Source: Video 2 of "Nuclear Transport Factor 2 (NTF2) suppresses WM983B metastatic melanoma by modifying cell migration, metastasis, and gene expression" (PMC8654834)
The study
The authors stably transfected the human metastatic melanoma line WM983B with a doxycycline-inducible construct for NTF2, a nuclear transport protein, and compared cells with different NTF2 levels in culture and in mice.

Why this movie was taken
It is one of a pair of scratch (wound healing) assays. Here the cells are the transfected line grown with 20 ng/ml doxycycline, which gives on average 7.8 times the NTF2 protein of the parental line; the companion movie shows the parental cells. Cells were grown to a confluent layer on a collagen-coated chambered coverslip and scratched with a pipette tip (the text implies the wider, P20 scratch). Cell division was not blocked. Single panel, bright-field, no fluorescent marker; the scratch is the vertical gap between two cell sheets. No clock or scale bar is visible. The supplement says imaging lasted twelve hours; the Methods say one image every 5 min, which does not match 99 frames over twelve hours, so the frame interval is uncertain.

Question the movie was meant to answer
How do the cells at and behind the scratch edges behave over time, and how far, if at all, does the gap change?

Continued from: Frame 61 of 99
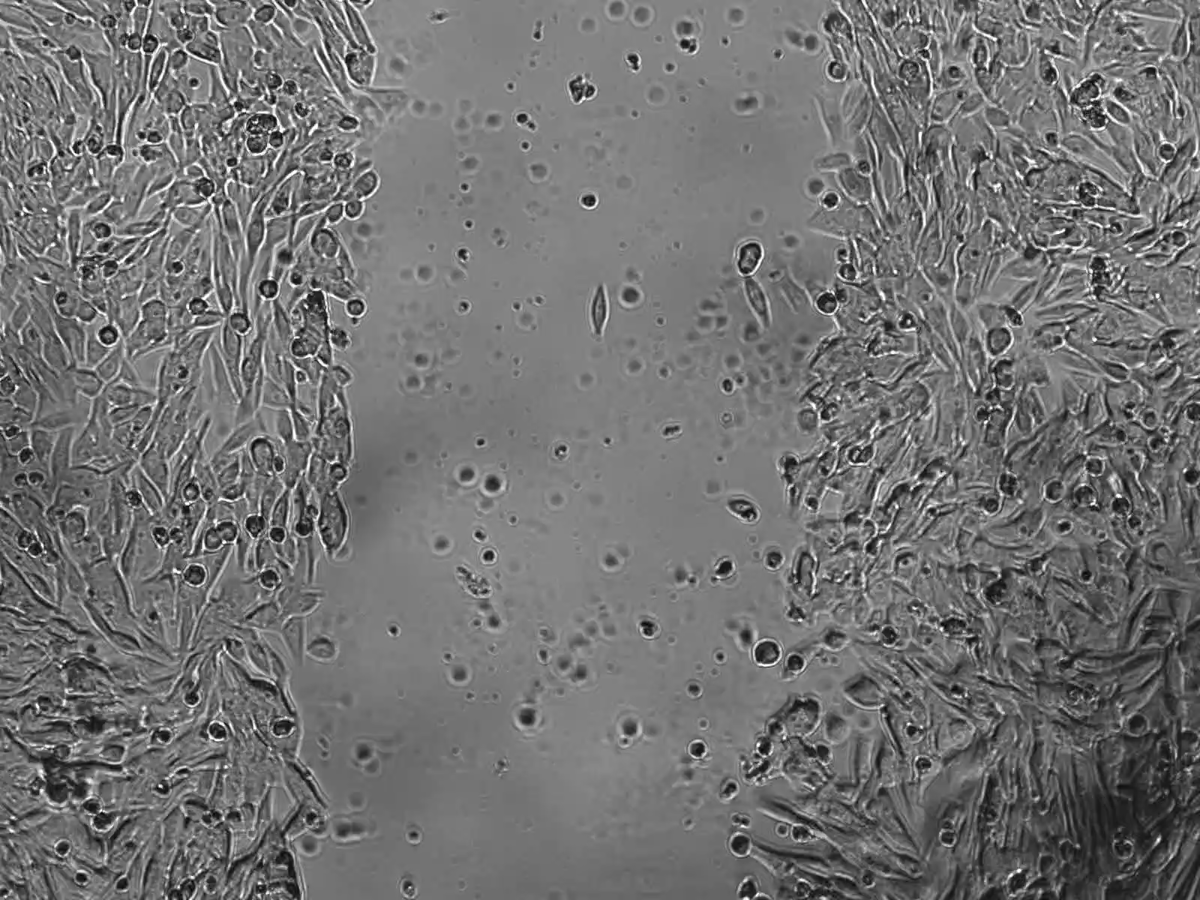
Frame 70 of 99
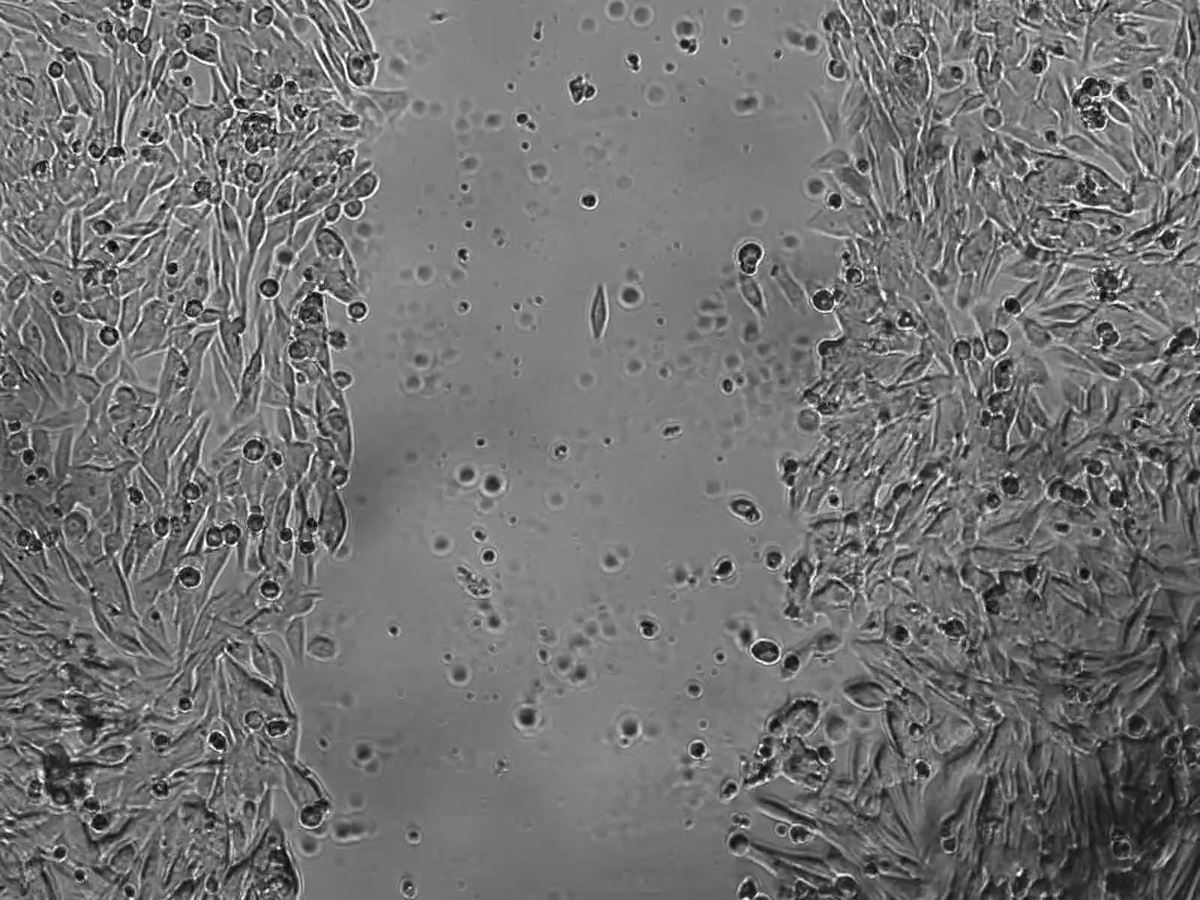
The sheets keep turning over cells without converting that activity into wound closure: after roughly 345 to 505 minutes, both margins still lie close to their starting lines. Just behind the right margin, the rounded pair soon loses its spherical outlines among the spindles, which fits two daughters respreading and strengthens the mitosis reading. Deeper in that sheet, another cell rounds up beside an already round neighbour and then looks paired, possibly a second division. Nearby, a compact dark cell loosens into a ragged cluster, more like apoptotic blebbing. Any new cells are absorbed locally, with no visible outward push.

Edge cells still probe the collagen. On the upper right margin, rounded cells flatten into pointed fronts, and the outline beside the older spindle becomes a second slender spindle in the gap, probably the fan-shaped edge cell pulling away. On the lower left an edge cell's tip swells and rounds.

In the gap, the isolated spindle keeps its length and place, so its adhesions now hold. The older spindle slides a little further along the wound. The large oval cell beside it grows a smaller lobe at one end but does not separate, so division there is unconfirmed.

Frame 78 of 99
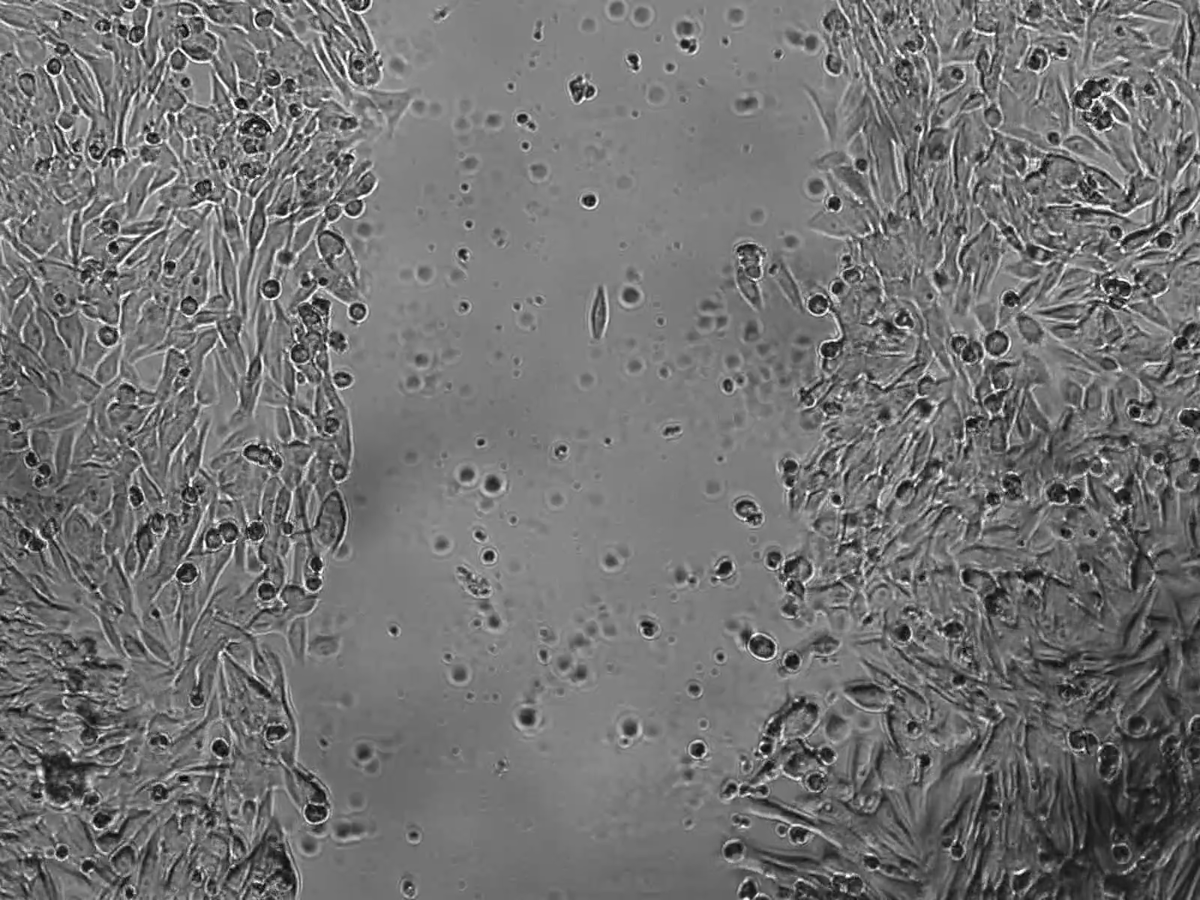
The sheets keep producing new cells, yet the wound stays open: after roughly 385 to 565 minutes, both margins still lie close to their starting lines. Deep in the lower right sheet, a cell rounds up early in the interval, stays spherical for several frames, then becomes a close pair by the end. That sequence fits mitotic rounding followed by cytokinesis, the clearest support so far that cells with extra NTF2 can divide. The cell touching it also rounds and briefly shows a line across its middle, possibly another division. In the left sheet, a round cell splits into a pair that soon elongates. None of these produces a visible outward push on the edge.

On the upper left margin, the flattened edge cell sharpens into a fan with two pulled-out corners, probably renewed actin-driven spreading, and its body lies within the fan just beyond the old edge. Opposite, part of the ragged right edge rounds into a small cluster, suggesting lost grip.

In the gap, the isolated spindle stays put, and the lobed cell beside the older spindle abruptly loses its smooth outline and stays rough for several frames, as in vigorous blebbing. A body further down that had been stretched out rounds up again with granules attached to it, so early spreading there did not last.

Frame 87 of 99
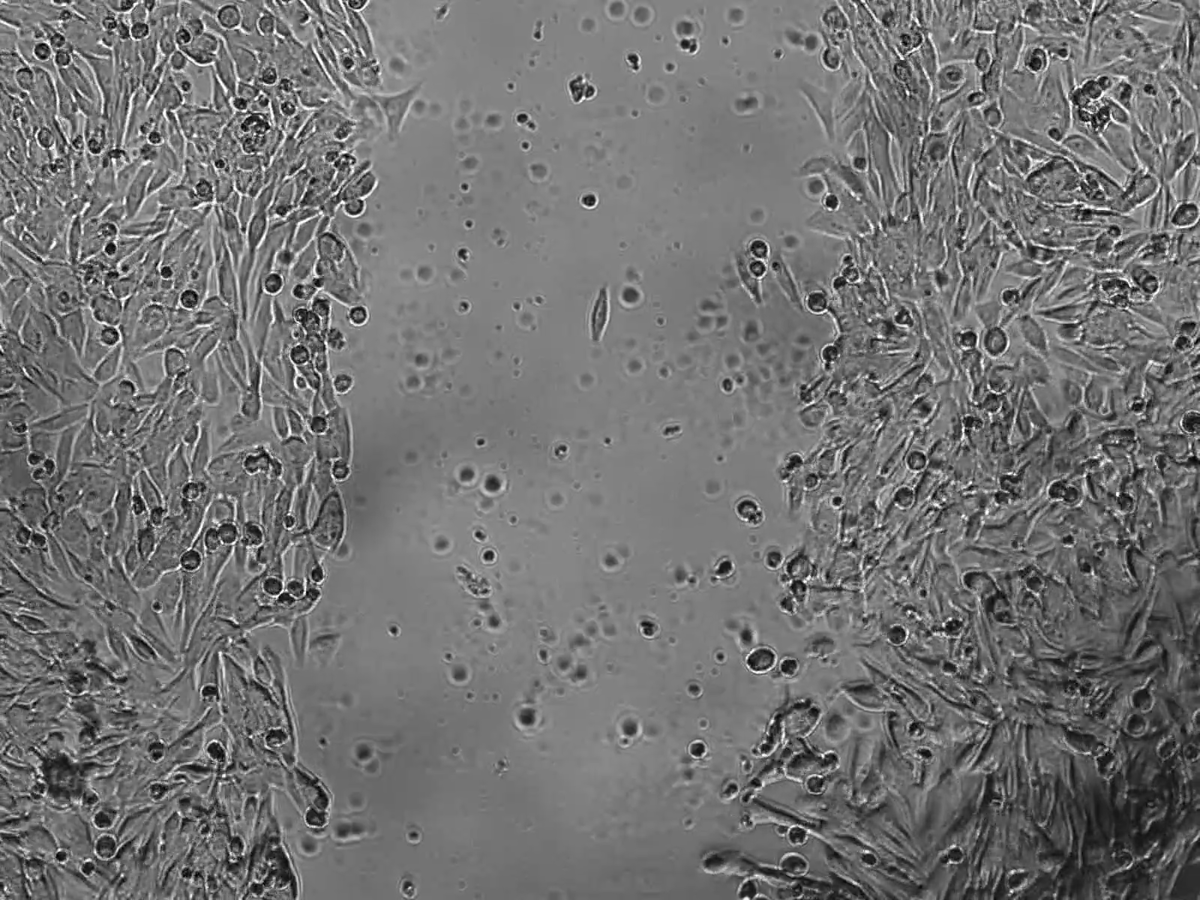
The sheets keep preparing and completing divisions, but the wound still does not close: after roughly 430 to 630 minutes, both margins remain close to their starting lines. In the middle of the right sheet, two neighbouring cells round up one after the other and stay spherical, which fits mitotic entry, although neither has yet split. The close pair seen deeper in that sheet has lost its clear outlines, probably because the daughters are respreading.

Beside the older spindle in the gap, the lobed body that had turned rough quickly resolves into two smooth spheres, one slightly larger than the other. They stay round, whereas the pairs within the sheets soon lost their round shape. A division whose daughters cannot grip the collagen, or a dying cell breaking in two, could each produce this.

At the lower right margin, one edge cell changes from round to elongated and pushes a blunt end into the gap by about one round-cell diameter, without its neighbours following. The fan-shaped cell on the upper left creeps only slightly outward and the isolated spindle stays where it is, so adhesion and spreading still do not become sustained migration.

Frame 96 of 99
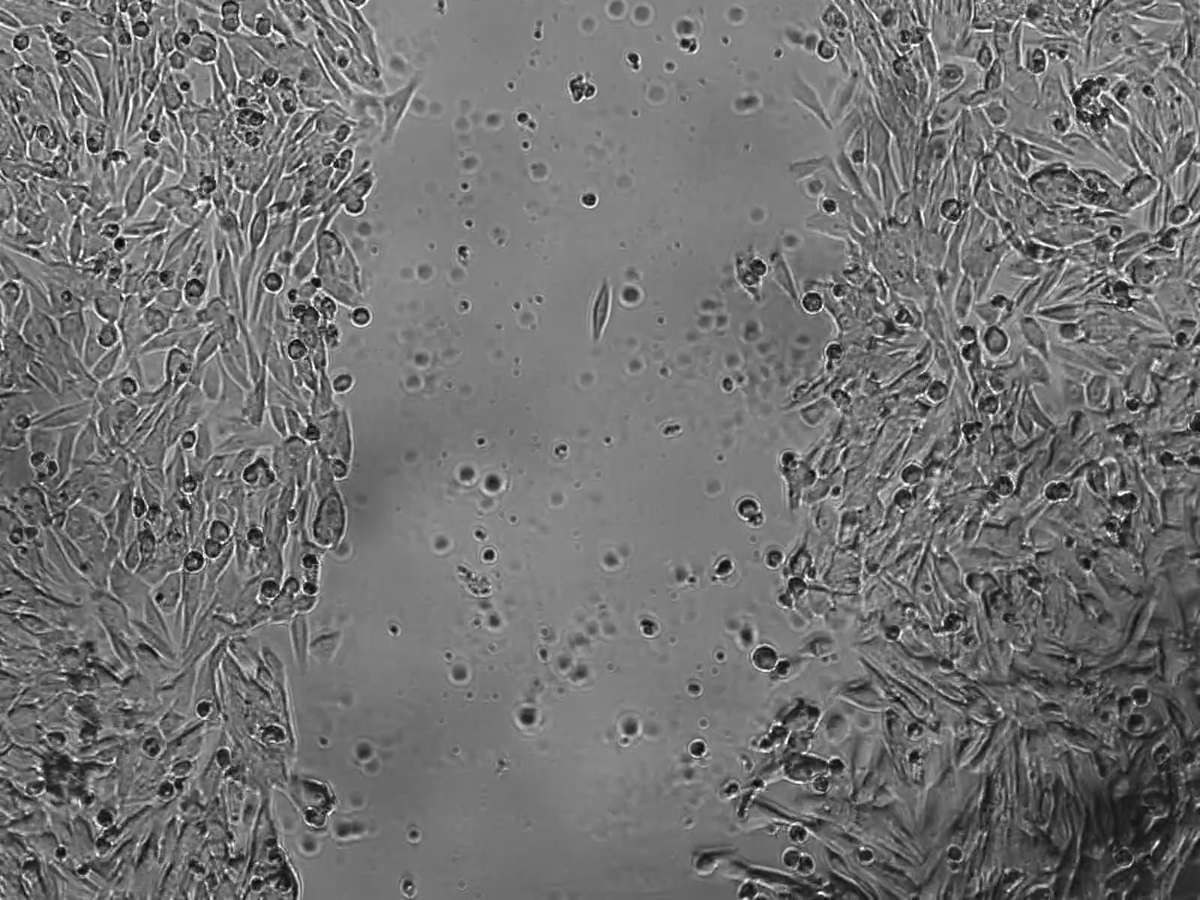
The cells keep dividing almost to the end of the movie, yet the wound remains open: after roughly 475 to 700 minutes, both margins lie close to their starting lines. Deep in the lower right sheet, one of two neighbouring round cells rounds up at the start of the interval and splits into a close pair about seven frames later, some 35 to 50 minutes. This fits mitotic rounding and cytokinesis; the daughters remain beside each other without visibly displacing the edge. The two round cells in the middle of that sheet are still unsplit, so either mitosis is slow there or their rounding has another cause.

Beside the older spindle in the gap, the two small spheres draw together and shift onto the spindle itself. They still do not spread, which leans toward fragments or failing daughters.

At the upper left margin, the fan-shaped cell swings into a long bar parallel to the wound, its body now outside the old edge and joined to the sheet by a thinning veil. A very thin, forked cell stands off the upper right margin, and the lower right cell extends its blunt end slightly further. On the lower left, the swollen edge cell thickens into a lumpy mass. The isolated spindle stays put. Limited traction or polarity probably prevents this activity from becoming migration, but the movie alone cannot attribute that to NTF2.

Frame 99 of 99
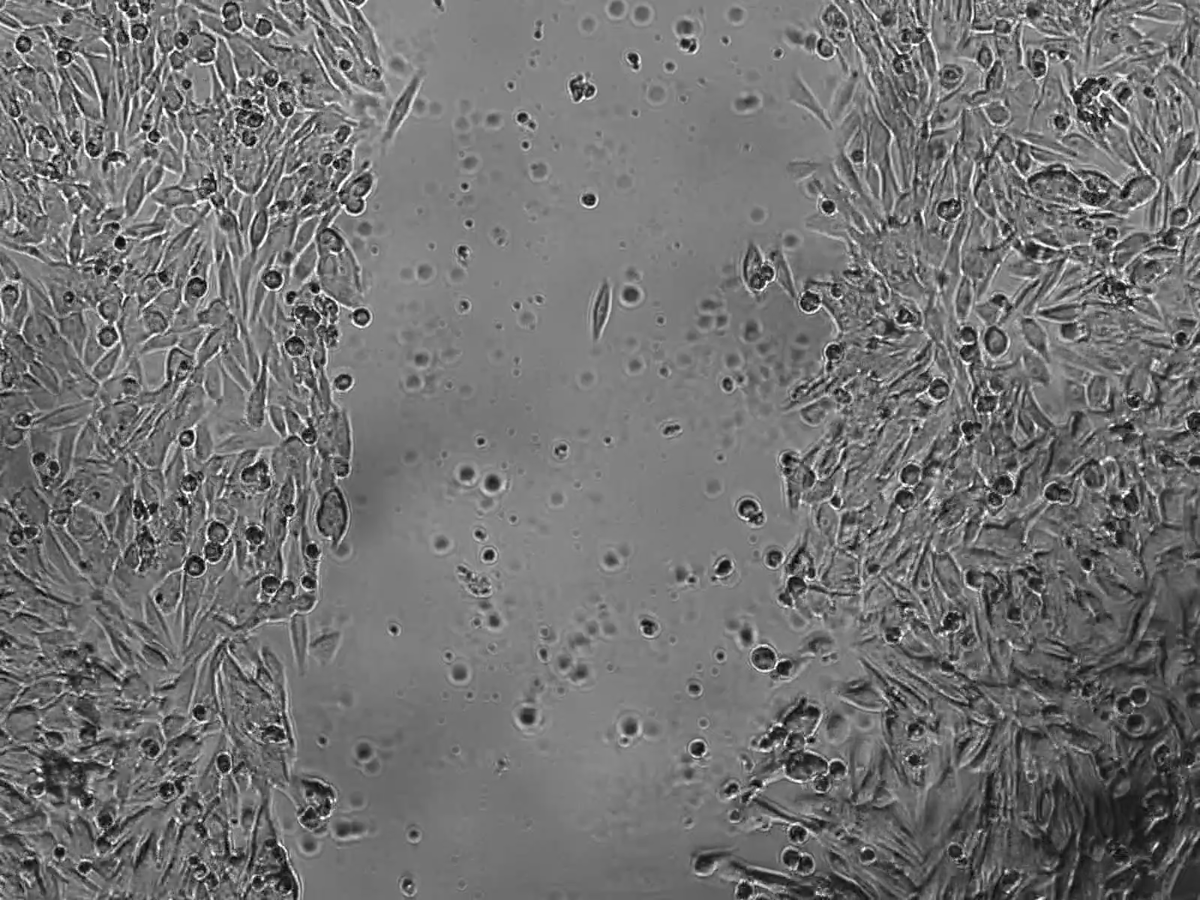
The cells end the movie still remodelling locally, with the wound open: after roughly 490 to 720 minutes, both margins lie close to their starting lines. At the upper left margin, the edge cell withdraws its trailing veil within about two frames and becomes a slim spindle in the gap, visibly separate from its neighbours. This fits release of its rear adhesions. Since it first stretched out, its body has moved only about one and a half round-cell diameters, so it has left the sheet without travelling far.

Beside it, nothing follows: the neighbouring edge cells keep their places. Across the gap, the older spindle shows clearly again with the two small round bodies lying over its flank. They have not spread, so whether they were daughters or fragments stays open. That spindle has slid more than half its length since mid-movie, but along the wound instead of across it. At the lower left, the swollen edge cell stays lumpy, probably blebbing.

Overall, these cells spread, probe, occasionally detach from the edge and apparently divide, but neither traction nor crowding closes the gap. Whether extra NTF2 is responsible cannot be judged from this movie alone.

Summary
WM983B melanoma cells form a dense sheet of aligned spindles. The scratch gives the sheet a free edge, where cells could protrude, grip collagen and pull forward. Times are ranges because the frame interval is uncertain. By about 1.8–2.6 h (frame 22), many round edge cells had spread, merged or disappeared, and wedge- and fan-shaped cells faced the gap. By 4.2–6.1 h (frame 51), an upper left edge cell had extended a process, and two cells in the gap were spindles. From about 5 h, round cells became close pairs within the sheets, probably dividing; one took some 35–50 min from rounding to splitting. Others broke into granular clusters, probably dying. A few single cells left the edge: probably a fan-shaped one on the right from about frame 60, and the upper left cell, which detached at the very end (8.2–12 h, frame 99). A lower right cell also reached inward. Cells shuffled locally throughout, without a shared flow, so neither traction nor proliferation moved the sheets appreciably. NTF2 and nuclear transport are not visible here.

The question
The movie answers the descriptive question clearly. Edge cells recover, spread and probe the collagen, while cells behind them shift locally, round up, and apparently divide or die. The gap barely changes: away from the single cells that reach out or detach, both margins stay within a few percent of the gap width of their early positions, and the sheets show no net movement inward. In the companion movie of parental cells, measured the same way, the gap narrows by roughly three quarters. That fits slower closure with more NTF2, but it is not proof: the parental wound starts only about half as wide, its cells are rounder and less aligned at the start, and each condition is one field. A doxycycline-treated control without the NTF2 construct, and matched wounds, are needed. Without a scale bar I cannot give a distance, and the uncertain interval prevents a reliable rate.

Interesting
First, cells freed from neighbours still do not cross the gap. The isolated spindle, once attached, lengthens but stays put (frames 51–99), and the older spindle near the right margin slides more than half its length, but along the wound. The limit may therefore lie within the cell, in adhesion turnover or polarity, rather than in crowding. I am confident of the behaviour but unsure of the cause. Tracking sparse cells with labelled paxillin and actin, with and without doxycycline, would test it.

Second, these spindles and several edge cells lie roughly parallel to the wound, and one moves that way. The tip may have stripped or combed the collagen, guiding or impeding cells; this is a guess from few cells. Collagen imaging, or a removable-insert gap that spares the coating, would test it.

Third, apparent divisions and deaths occur together without visible outward push. Loss may offset gain, or new cells may simply fit into existing spaces. I am fairly sure of some divisions, less sure of deaths; a body in the gap that became two small, never-spreading spheres could be either. Two cells that rounded late stayed unsplit for about 1.1 h or more. A histone reporter with a caspase dye would count both, compared with parental cells.

